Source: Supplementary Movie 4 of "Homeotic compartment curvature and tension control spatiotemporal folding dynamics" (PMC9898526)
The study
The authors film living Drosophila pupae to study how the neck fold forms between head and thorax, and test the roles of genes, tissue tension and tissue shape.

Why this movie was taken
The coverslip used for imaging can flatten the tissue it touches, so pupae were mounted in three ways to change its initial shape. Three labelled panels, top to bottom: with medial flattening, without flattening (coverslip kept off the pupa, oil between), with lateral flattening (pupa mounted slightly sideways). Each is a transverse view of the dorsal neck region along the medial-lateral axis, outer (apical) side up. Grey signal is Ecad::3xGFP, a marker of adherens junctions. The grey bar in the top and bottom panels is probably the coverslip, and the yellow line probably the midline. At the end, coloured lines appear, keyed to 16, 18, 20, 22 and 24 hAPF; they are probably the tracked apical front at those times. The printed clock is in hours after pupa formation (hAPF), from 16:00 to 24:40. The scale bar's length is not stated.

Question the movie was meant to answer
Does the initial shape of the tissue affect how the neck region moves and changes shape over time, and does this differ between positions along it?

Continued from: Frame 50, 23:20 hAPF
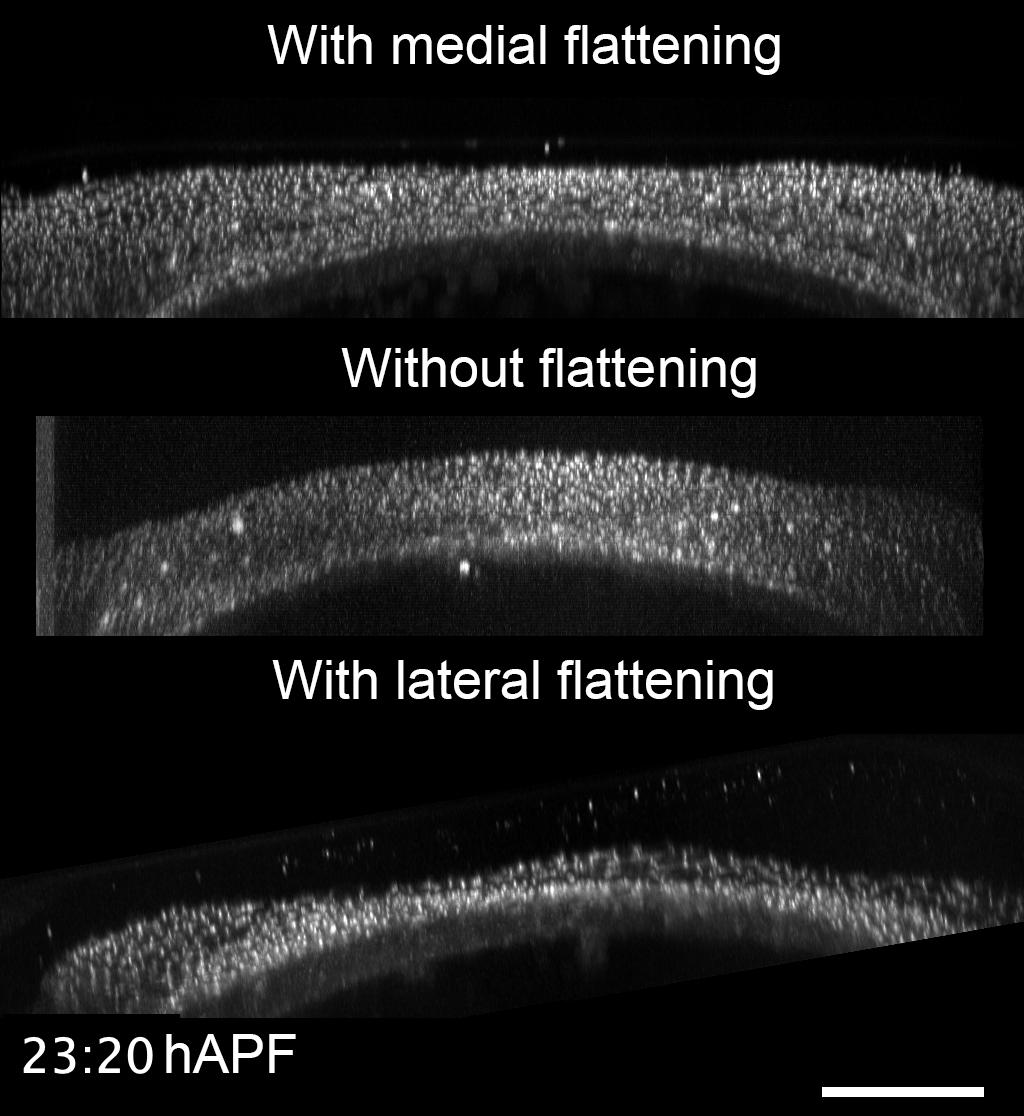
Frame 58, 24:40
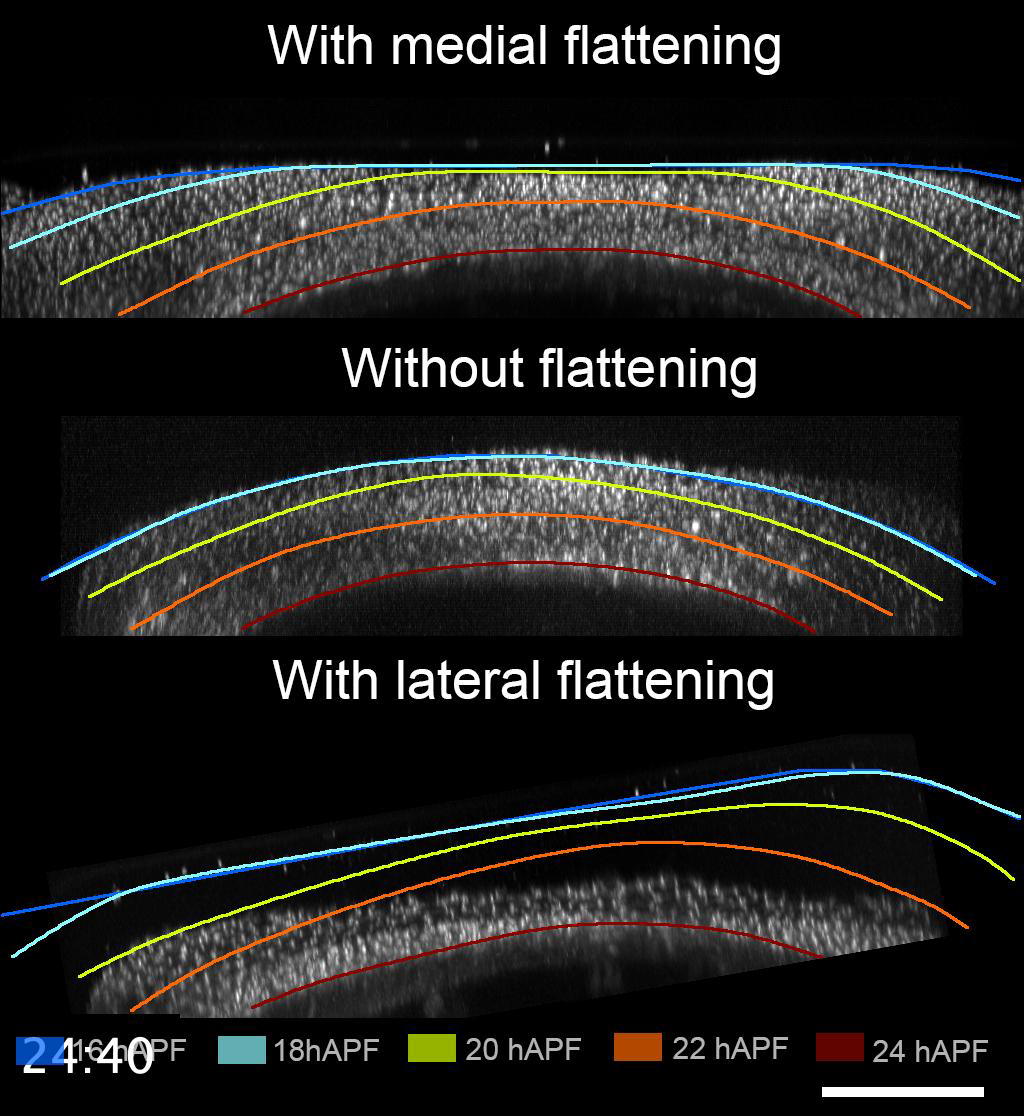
The neck keeps folding inward until the last new image, at 24:20, and the traced fronts now summarise how starting shape affected it. With medial flattening, only the bent flanks move by 18 hAPF, while the flat centre barely sinks before 20 hAPF, then accelerates. The unflattened arch scarcely moves by 18 hAPF, then its flanks lead and its midline descends. From 22 to 24 hAPF these two midlines sink by nearly equal distances, although the unflattened one, having started earlier, ends having travelled about a quarter farther. With lateral flattening, the straight profile becomes an off-centre dome; its midline drops much more over those two hours than the other two, but that includes withdrawal from the cuticle.

All three thus approach a similar arch, as tension acting on evolving curvature would predict. Yet the still, curved neck before 18 hAPF suggests curvature needs rising contractility or falling resistance, neither visible here.

Below the front, the faint layer at the medially flattened midline is about as thick as at the start, so the sheet there has been displaced with little shortening. On the unflattened flanks it has thinned strongly, so those cells may have shortened, though dimming with depth could contribute. The tissue image is held from 24:20, so its stillness is not evidence that folding stopped.

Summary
The neck epithelium folds inward as a one-cell-thick sheet whose E-cadherin junctions can transmit actomyosin tension. Tension along a curved sheet should pull it inward, while a flat sheet gains little inward force. At 16:00 the mounts impose three shapes: a straight centre with bent flanks, a smooth arch, and a straight flank with a sharply bent opposite side. By 18:00 the medially flattened flanks and the far end of the laterally flattened flank have sunk, but the unflattened arch has barely moved. Without flattening, both flanks sink by 19:20, followed by the midline, which is clearly moving by 21:00. With medial flattening, the centre stays near the surface until about 20:00, becomes arched by 21:40, then sinks steadily. With lateral flattening, the sharply bent side holds until 19:20, then drops abruptly from the probable cuticle by 20:00, and the sheet rounds into an off-centre dome. By 24:00 all three fronts are convex and deep. Tension and myosin are not visible, so the force explanation remains an inference.

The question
Partly. Starting shape affects when and where the neck sinks, and its effect depends on position. The 24:40 traces show this best: with medial flattening, the flanks drop by 18 hAPF while the straight centre barely sinks before 20 hAPF; the unflattened midline has clearly moved by then. From 22 to 24 hAPF these midlines sink nearly equally, so flattening mainly delays the centre. The 18:00 and 21:00 frames confirm this in tissue. Lateral flattening shifts the pattern off-centre, but whole-tissue withdrawal confuses its depth, and its bent side was late despite its curvature. One pupa is shown per mount, and coverslip contact could itself restrain movement. The printed clock advances unevenly: another movie of the same medially flattened pupa dates the same images 20 to 40 minutes later, so small timing differences should not be pressed. That study's ablation movie adds support: after both lateral sides are cut, a flattened centre stays nearly straight and sinks less than a third as far as the uncut one, while a cut but arched neck sinks at first and slows as its arch flattens. Cutting also changes tension and attachment, so the movie here does not by itself establish curvature as the mechanism.

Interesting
First, the unflattened arch stays still from 16 to 18 hAPF despite its curvature. Contractility may have to rise, or attachment to fall, before curvature matters. I am confident of the delay in this pupa, less so of the cause, since staging could differ. Myosin imaging and laser ablation at successive ages, with matched staging, would test this.

Second, the laterally flattened tissue withdraws from the probable cuticle, suddenly on its bent side between 19:20 and 20:00, leaving Ecad specks in the gap, clear at 21:40. Release of apical attachments may permit folding, or mounting may have forced the separation. The withdrawal is clear, its role uncertain. In the pupal wing, apical matrix attachments that depend on Dumpy hold the margin to the cuticle [PMC4574473]; imaging Dumpy here, and cutting attachments early, would separate these.

Third, the faint layer below the neck junctions thins on the unflattened flanks as the front sinks, by about a third between 18:00 and 19:20, yet keeps its thickness at the medially flattened midline. Cells may shorten from apex to base in some places and be carried inward whole in others. I am only moderately sure, because signal dims with depth and the mounts differ in brightness; membrane and basal markers, with single-cell tracking, would tell.

